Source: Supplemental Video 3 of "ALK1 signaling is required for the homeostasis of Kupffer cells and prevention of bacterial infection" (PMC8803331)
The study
The authors delete the BMP receptor ALK1, or Smad4, the common Smad used for transcriptional responses to BMPs, in mice, and examine Kupffer cells, the resident macrophages that sit in the liver sinusoids and are exposed to flowing blood.

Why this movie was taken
It compares Kupffer cells and blood-borne bacteria in two genotypes. Left panel: Smad4(fl/fl) control mouse. Right panel: Smad4(fl/fl);Vav1-cre mouse, in which Smad4 is deleted in blood-forming stem cells and their progeny as well as in Kupffer cells. Confocal intravital microscopy of the liver of anaesthetised mice, 20x objective. Red: Kupffer cells, labelled with injected PE anti-F4/80. Green: CFSE-labelled Listeria monocytogenes (Lm), 4×10^7 CFU injected into the tail vein as imaging began. Images every 5 s for about 25 min; a clock is printed at the lower right of each panel. Scale bar given as 50 µm in the legend; the printed label is too small to confirm this.

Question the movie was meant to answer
How do circulating bacteria and Kupffer cells interact over the first 25 min after injection, and does this depend on Smad4?

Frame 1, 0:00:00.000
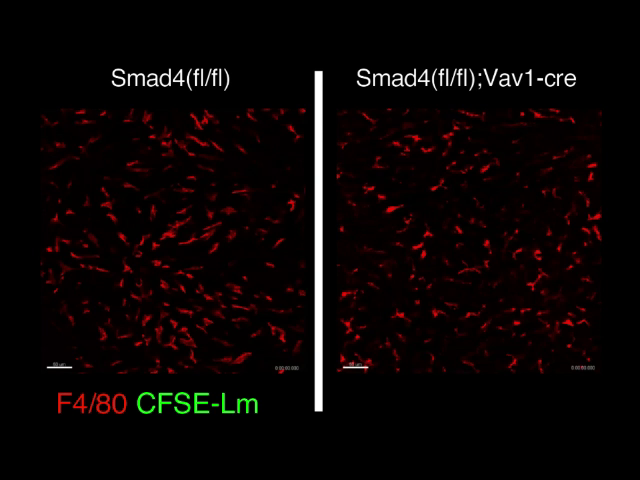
Kupffer cells, marked by anti-F4/80, sit inside the liver sinusoids, the narrow leaky capillaries running between plates of unlabelled hepatocytes. Portal and arterial blood percolates slowly past them toward the central veins, so these anchored macrophages can filter particles directly from the flow. In other work, they catch circulating Listeria within minutes using surface receptors, notably CRIg, then engulf them. The experiment asks whether that capture needs Smad4, which carries BMP signals from receptors such as ALK1 to the genes that maintain Kupffer cell identity.

At time zero the filter is in place but unchallenged: no CFSE-labelled bacteria are visible in either liver. In the control, many Kupffer cells are elongated and point toward a common centre, tracing sinusoids that probably converge on a central vein. The Smad4-deleted liver still holds plentiful F4/80-positive cells, many looking more compact or branched and less aligned, though a different position in the lobule could explain this. F4/80 shows that macrophages are present, not that they carry capture receptors. A later difference in capture therefore need not mean missing cells, and because Vav1-cre also deletes Smad4 in other blood cells, it would not by itself prove a defect within Kupffer cells.

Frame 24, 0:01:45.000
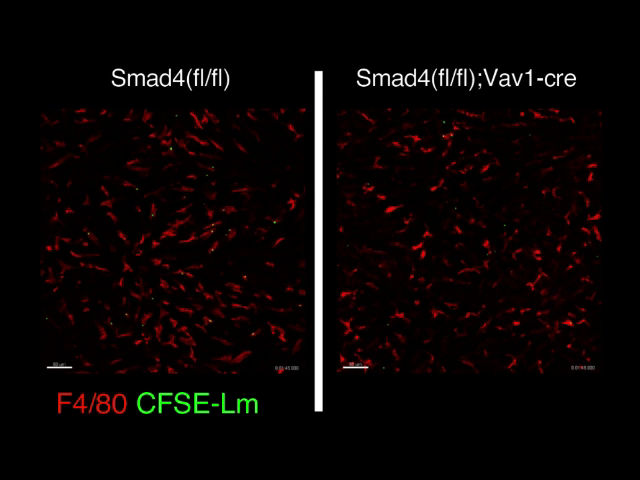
Circulating Listeria have now reached both livers, and the control Kupffer cells have begun pulling them out of the flow. The first CFSE-labelled bacteria appear at about 0:20 in both. By 1:45 about 18 have lodged in the control and stay fixed, most on or against F4/80-positive cells. Others are seen in one 5 s image only, probably swept onward in blood. Holding position against flow implies firm attachment. In other work, CRIg catches complement-coated particles and can bind bacterial lipoteichoic acid directly, as shown for Staphylococcus aureus (PMC13119966); it probably contributes to holding Listeria too. The Kupffer cells stay in place, so flow delivers the prey. Whether any bacterium is already inside a cell cannot be resolved here.

The Smad4-deleted liver has fixed only about six, and most of these lie beside or away from F4/80 signal. Bacteria flash through it at a broadly similar rate, so delivery alone does not readily explain the threefold gap. That is early evidence of weaker capture, with some of the retained bacteria perhaps lodged on endothelium or on macrophages out of focus.

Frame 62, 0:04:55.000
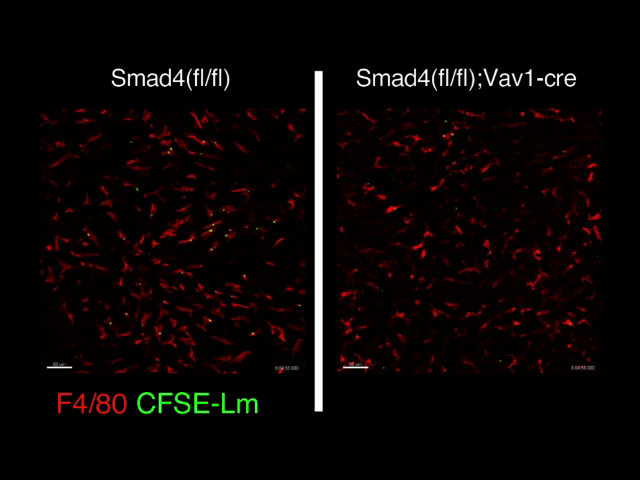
The control Kupffer cells keep filtering, and their catch is cumulative: 17 of the 18 bacteria held at 1:45 are still in place, and new ones bring the total to about 27 by 4:55. Some cells or tight neighbouring groups now carry two or more, so a first capture does not seem to block a second. Most retained CFSE signal overlaps F4/80, as expected if the macrophages are the main trap, whether the bacteria are bound or already engulfed. Capture is far from certain even here: dozens more bacteria each appear in a single 5 s image and are gone in the next. The macrophages themselves stay put.

The Smad4-deleted liver shows turnover with little net gain. It still holds only about half a dozen, two of them dimming toward 4:55, while the upper F4/80-positive cluster gains a second bacterium near 2:40. Yet about as many bacteria flash through this field as through the control in the same three minutes. Equal traffic with a widening gap in retention strengthens the case for weaker capture, perhaps through fewer receptors or poorer adhesion, over unequal delivery.

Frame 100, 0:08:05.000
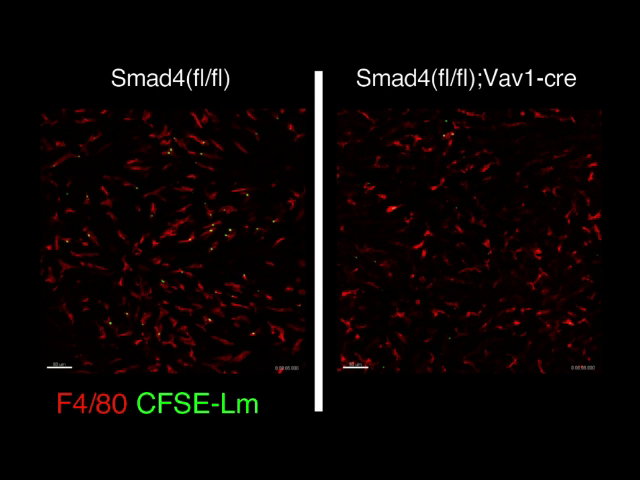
The control Kupffer cells keep capturing at much the same pace: 25 of the 27 bacteria held at 4:55 remain, and additions bring the total to about 37, some on cells already holding bacteria. Near 8:00 an especially bright CFSE-positive particle lodges against a macrophage just below the centre, perhaps several bacteria arriving together. Total retained CFSE signal rises by nearly half, so neither supply nor capture capacity yet appears limiting. The persistence argues for stable attachment or uptake; the rare losses could mean detachment, movement out of focus or degradation.

The Smad4-deleted liver is still supplied, with more than 30 bacteria passing in these three minutes, but it holds no more at 8:05 than at 4:55. Most passing bacteria are visible in one 5 s image only, and they lie over strong F4/80 signal no more often than its area predicts. The movie therefore shows low capture, but cannot show whether contact fails to become attachment. A few bacteria do stay fixed, including one away from visible F4/80 throughout, perhaps held by endothelium or an out-of-focus macrophage. The macrophages in both livers remain anchored.

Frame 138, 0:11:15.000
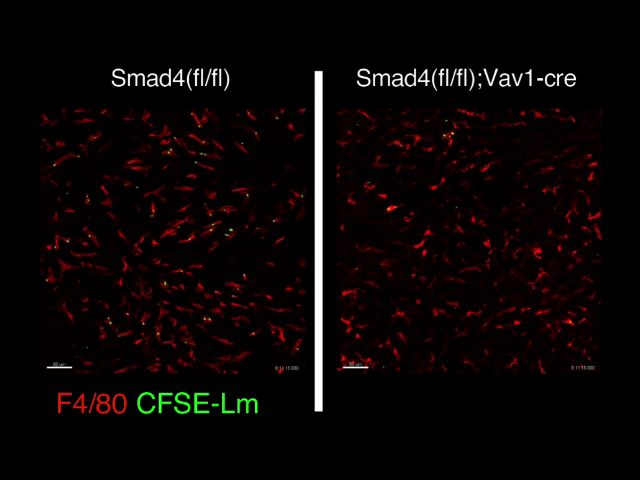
The control Kupffer cells are still clearing Listeria from blood eleven minutes after injection. Thirty-four of the 37 bacteria held at 8:05 remain in place, and new arrivals bring the total to about 49, including on elongated cells in the upper part of the field and left of its centre. CFSE signal also grows at sites already loaded. Fewer bacteria are now seen passing through than during the first eight minutes, as expected if the circulating supply is beginning to fall, but capture has not yet slowed.

The Smad4-deleted liver again gains little, although as many or more bacteria pass through it; nearly all are gone in the next 5 s image. Continued arrivals with few retained support a low probability of capture, perhaps from reduced receptor display. In other work, losing the ALK1 ligands GDF2 and BMP10 from stellate cells nearly abolishes VSIG4 (CRIg) on liver macrophages (PMC11509670), so this is plausible. Capture is not abolished, however: the upper cluster keeps its bacteria, and from about 8:30 a compact, strongly F4/80-positive macrophage carries new CFSE signal. Two long-held bacteria still lie away from visible F4/80.

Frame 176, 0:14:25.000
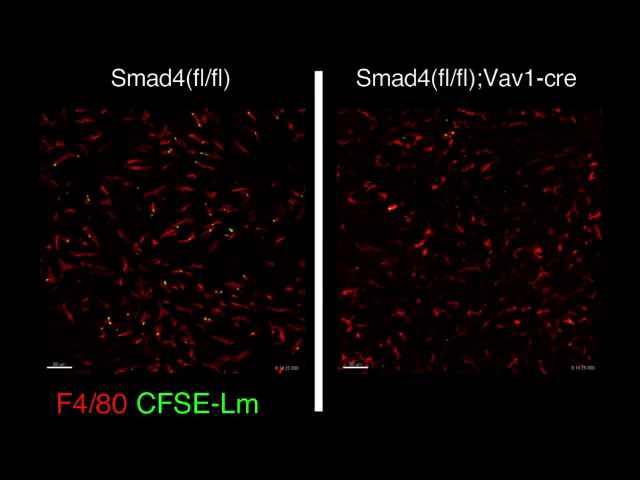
The control Kupffer cells are now loading established sites more than starting new ones. Forty-five of the 49 bacteria held at 11:15 persist, and only about half a dozen new sites appear, bringing the total to roughly 53. Yet the retained CFSE signal still rises by about a quarter, because some 20 loaded sites brighten, including the bright particles below and right of the centre. Further bacteria probably lodge on already loaded cells, though loads moving within a cell or into focus could contribute. Stability over three minutes of flow suggests firm binding or completed uptake, which cannot be told apart here. The macrophages are therefore not yet saturated.

Listeria still reach the Smad4-deleted liver, with about 30 or more passing since 11:15, more than in the control over the same time. Nearly all last a single 5 s image and most lie in gaps off visible F4/80, so they show continued delivery more than failed contact. Those first seen at 14:20-14:25 cannot yet be called captured. The compact loaded macrophage and the upper cluster keep their bacteria, so a few sites retain well. A reduced probability of capture, perhaps from less CRIg, would fit better than a uniform inability to hold prey.

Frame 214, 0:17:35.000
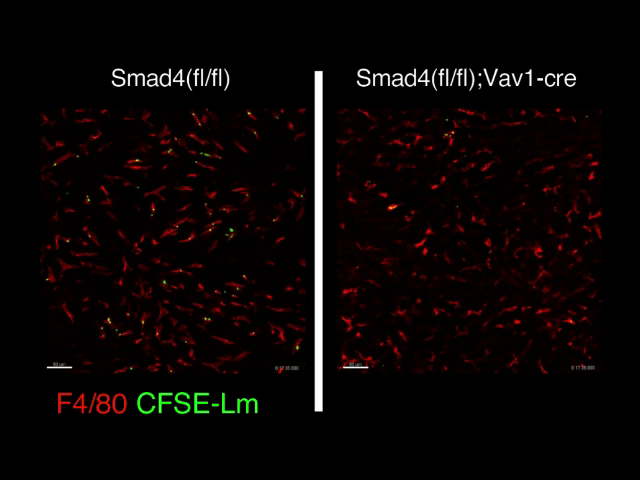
The control Kupffer cells still hold nearly all their earlier catch, 50 of 53, but capture is now slowing: only about three new sites appear. The clearest is a bright CFSE-positive particle that arrives beside an elongated macrophage in the upper left at about 17:30 and lies on it by the next 5 s image, a capture caught almost as it happens. CFSE signal also strengthens at sites already loaded, near the upper centre and at lower left. A free supply evidently remains at 17:35, although fewer bacteria now pass through than in any earlier three minutes, which favours a falling supply as the reason for the slowing.

The Smad4-deleted liver is still supplied too, with at least twice as many bacteria passing as in the control, but retains almost nothing new. Those unresolved at 14:25 do not stay, and bacteria seen around 16:45 are in different places in each successive image, so they are separate passages rather than a group that attaches and then detaches. Their lack of retention fits weak capture, probably from too few receptors such as CRIg, but contact itself cannot be judged. The compact macrophage and upper cluster keep their loads, as do the long-held bacteria off F4/80, so flow does not dislodge everything.

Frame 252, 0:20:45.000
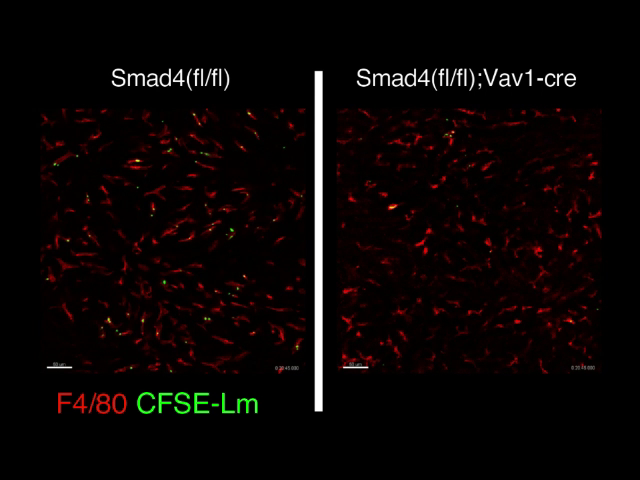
The control Kupffer cells are now mainly holding their catch. About 44 of the 52 sites traced at 17:35 are still traceable at 20:45, with few additions, and total retained CFSE signal has levelled off. Two long-held bacteria that vanish outright, near 18:55 and 19:50, lay off visible F4/80, so retention away from macrophages may be less secure; other losses are gradual dimming. Two bacteria newly visible near the top and upper right of the control field at 20:45 also lie off F4/80 and may be passing through. Free bacteria therefore remain, but far fewer pass than in the first minutes. A plateau would be expected as the filter depletes its supply, though saturated macrophages could also produce one.

The Smad4-deleted liver still receives Listeria but keeps few new arrivals: nearly all last only one 5 s image, most without clear macrophage contact. Traffic is now broadly similar in the two fields, so passage alone does not show poorer blood clearance here. Its few competent sites gain, however: CFSE signal roughly doubles on the compact macrophage and a third bright spot appears in the upper F4/80-positive cluster near 19:35, from further capture or a load shifting into focus. One central bacterium stays fixed off visible F4/80.

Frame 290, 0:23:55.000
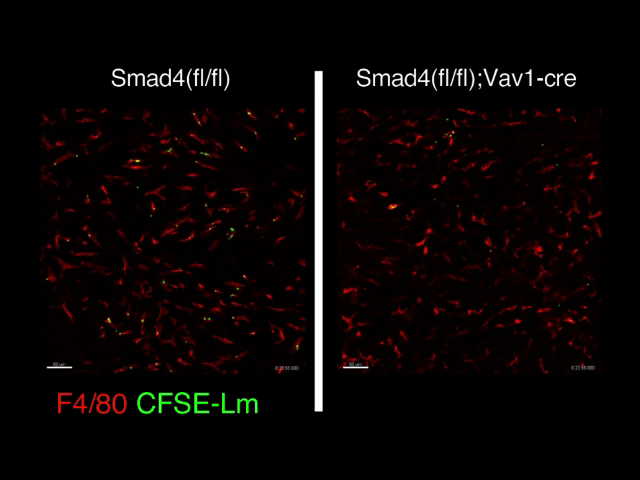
The control Kupffer cells hold most of their catch through 23:55, with no net gain. The two bacteria that lay off F4/80 at 20:45 are gone, as expected if they were passing through, while two others lodge near 21:00 and stay, one beside a cell at the upper right. Total retained CFSE signal falls by about a tenth as many sites dim, most clearly a bright one below the centre after about 22:50. Departure of one of several bacteria, early degradation, bleaching or a slow change in focus could each explain this. Nothing suggests widespread release.

The Smad4-deleted liver is still perfused with free Listeria. Single bacteria appear and are usually gone in the next 5 s image, and several are newly present together at 23:55, their fate unknown. One exception arrives near 21:35 in the upper right and stays for more than two minutes without visible F4/80 beneath it, so a new arrival can still lodge, perhaps on endothelium or an unseen macrophage. The compact macrophage and upper cluster remain loaded. Continued traffic with sparse F4/80-associated capture fits impaired Kupffer cell clearance, probably through fewer capture receptors, though one field per genotype cannot establish this.

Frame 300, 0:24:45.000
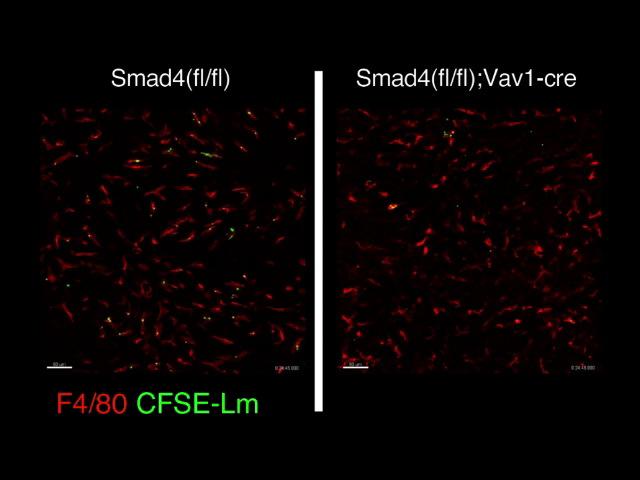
The control Kupffer cells end the recording holding nearly all the Listeria they held at 23:55, so the filter shows no general release. CFSE signal now extends farther along an already loaded elongated cell near the top, which could be another bacterium caught there, a load spreading along the cell or a shift in focus. A bacterium newly visible off F4/80 at lower left suggests that some remain free even here, so the control plateau need not mean the blood is fully cleared.

In the Smad4-deleted liver, all five of the bacteria unresolved at 23:55 are gone in the next 5 s image, and others come and go among the macrophages. The compact macrophage and upper cluster stay loaded, with CFSE signal perhaps added at the cluster's edge. The upper-right arrival has now held for about three minutes without visible F4/80. Over 25 minutes, plentiful Kupffer cells and continued traffic but little accumulation favour impaired capture, probably from fewer receptors such as CRIg, over macrophage absence; receptor levels are not shown.

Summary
Kupffer cells anchored in the liver sinusoids filter particles from passing blood, so flow brings the prey and firm adhesion decides what stays. Both livers have plentiful F4/80-positive cells and no visible Listeria at 0:00. CFSE-labelled bacteria appear at about 0:20 in both. By 1:45 about 18 are fixed in the control, mostly on Kupffer cells; 27 are held by 4:55, 49 by 11:15 and 53 by 14:25. Retained CFSE signal rises steadily to 14:25, increasingly at sites already loaded, slows by 17:35, levels off near 20:45 and dips slightly at the end. Most loaded sites persist for many minutes, which means firm attachment or uptake; this resolution cannot separate them. Passing bacteria become about threefold rarer in the control, so falling supply probably explains the slowing, although saturation may contribute.

The Smad4-deleted liver keeps receiving bacteria, but nearly all pass within one 5 s image, and it never holds more than about nine. A compact macrophage and an upper cluster hold and add to their loads, and a few bacteria lodge off visible F4/80. Its macrophages remain present throughout, yet accumulation stays sparse.

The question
The movie answers this partly. In the control, Kupffer cells catch circulating Listeria within two minutes and accumulate them, as 4:55 and 14:25 show; 20:45 and 24:45 show the catch retained. The Smad4-deleted liver holds about 6 against 18 at 1:45, 6 against 53 at 14:25 and 9 against 43 at the end. Traffic does not explain this: about 13-20 bacteria a minute flash through each field in the first five minutes, and later the mutant field sees at least as many as the control. Within these two fields, Smad4 loss therefore goes with a low probability of capture rather than absent macrophages or absent delivery. The movie does not show whether contact fails or attachment fails after contact. Causation is less secure: there is one field per genotype, blood bacteria are unmeasured, Vav1-cre also deletes Smad4 in other blood cells, and some Vav-cre lines recombine in endothelium too (PMC4401753). The study's companion movie of Vav1-cre ALK1 deletion shows a similar contrast, which supports a shared pathway. Reduced CRIg is plausible: Smad4-deficient Kupffer cells lose many signature genes, and losing the ALK1 ligands nearly abolishes VSIG4 (CRIg) on liver macrophages (PMC11509670). It is not shown here.

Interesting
First, capture is uneven. Some control cells hold several bacteria and keep gaining while neighbours hold none, and a compact macrophage in the Smad4-deleted liver loads well from about 8:30. This could reflect local flow, receptor differences or, in the mutant, escape from deletion, though deletion in this cross is reported to be efficient (PMC11509670). The unevenness is clear; its cause is unknown. Staining the imaged cells for Smad4 and CRIg, with a flow tracer, would test this.

Second, some bacteria stay fixed off visible F4/80, including a mutant-liver arrival from about 21:35 to the end and two in the control that vanish abruptly near 18:55 and 19:50 after more than ten minutes. Endothelium, platelets, neutrophils or an out-of-focus macrophage could hold them. I am moderately confident of the retention, not of the holder. Z-stacks with endothelial, platelet and neutrophil labels would identify it.

Third, many control Kupffer cells are elongated and aligned, whereas Smad4-deleted cells look more compact or branched. Smad4 may support their spreading along sinusoids, but lobule position could explain this; confidence is low. Shape measurements matched by zonation markers across several mice would decide.

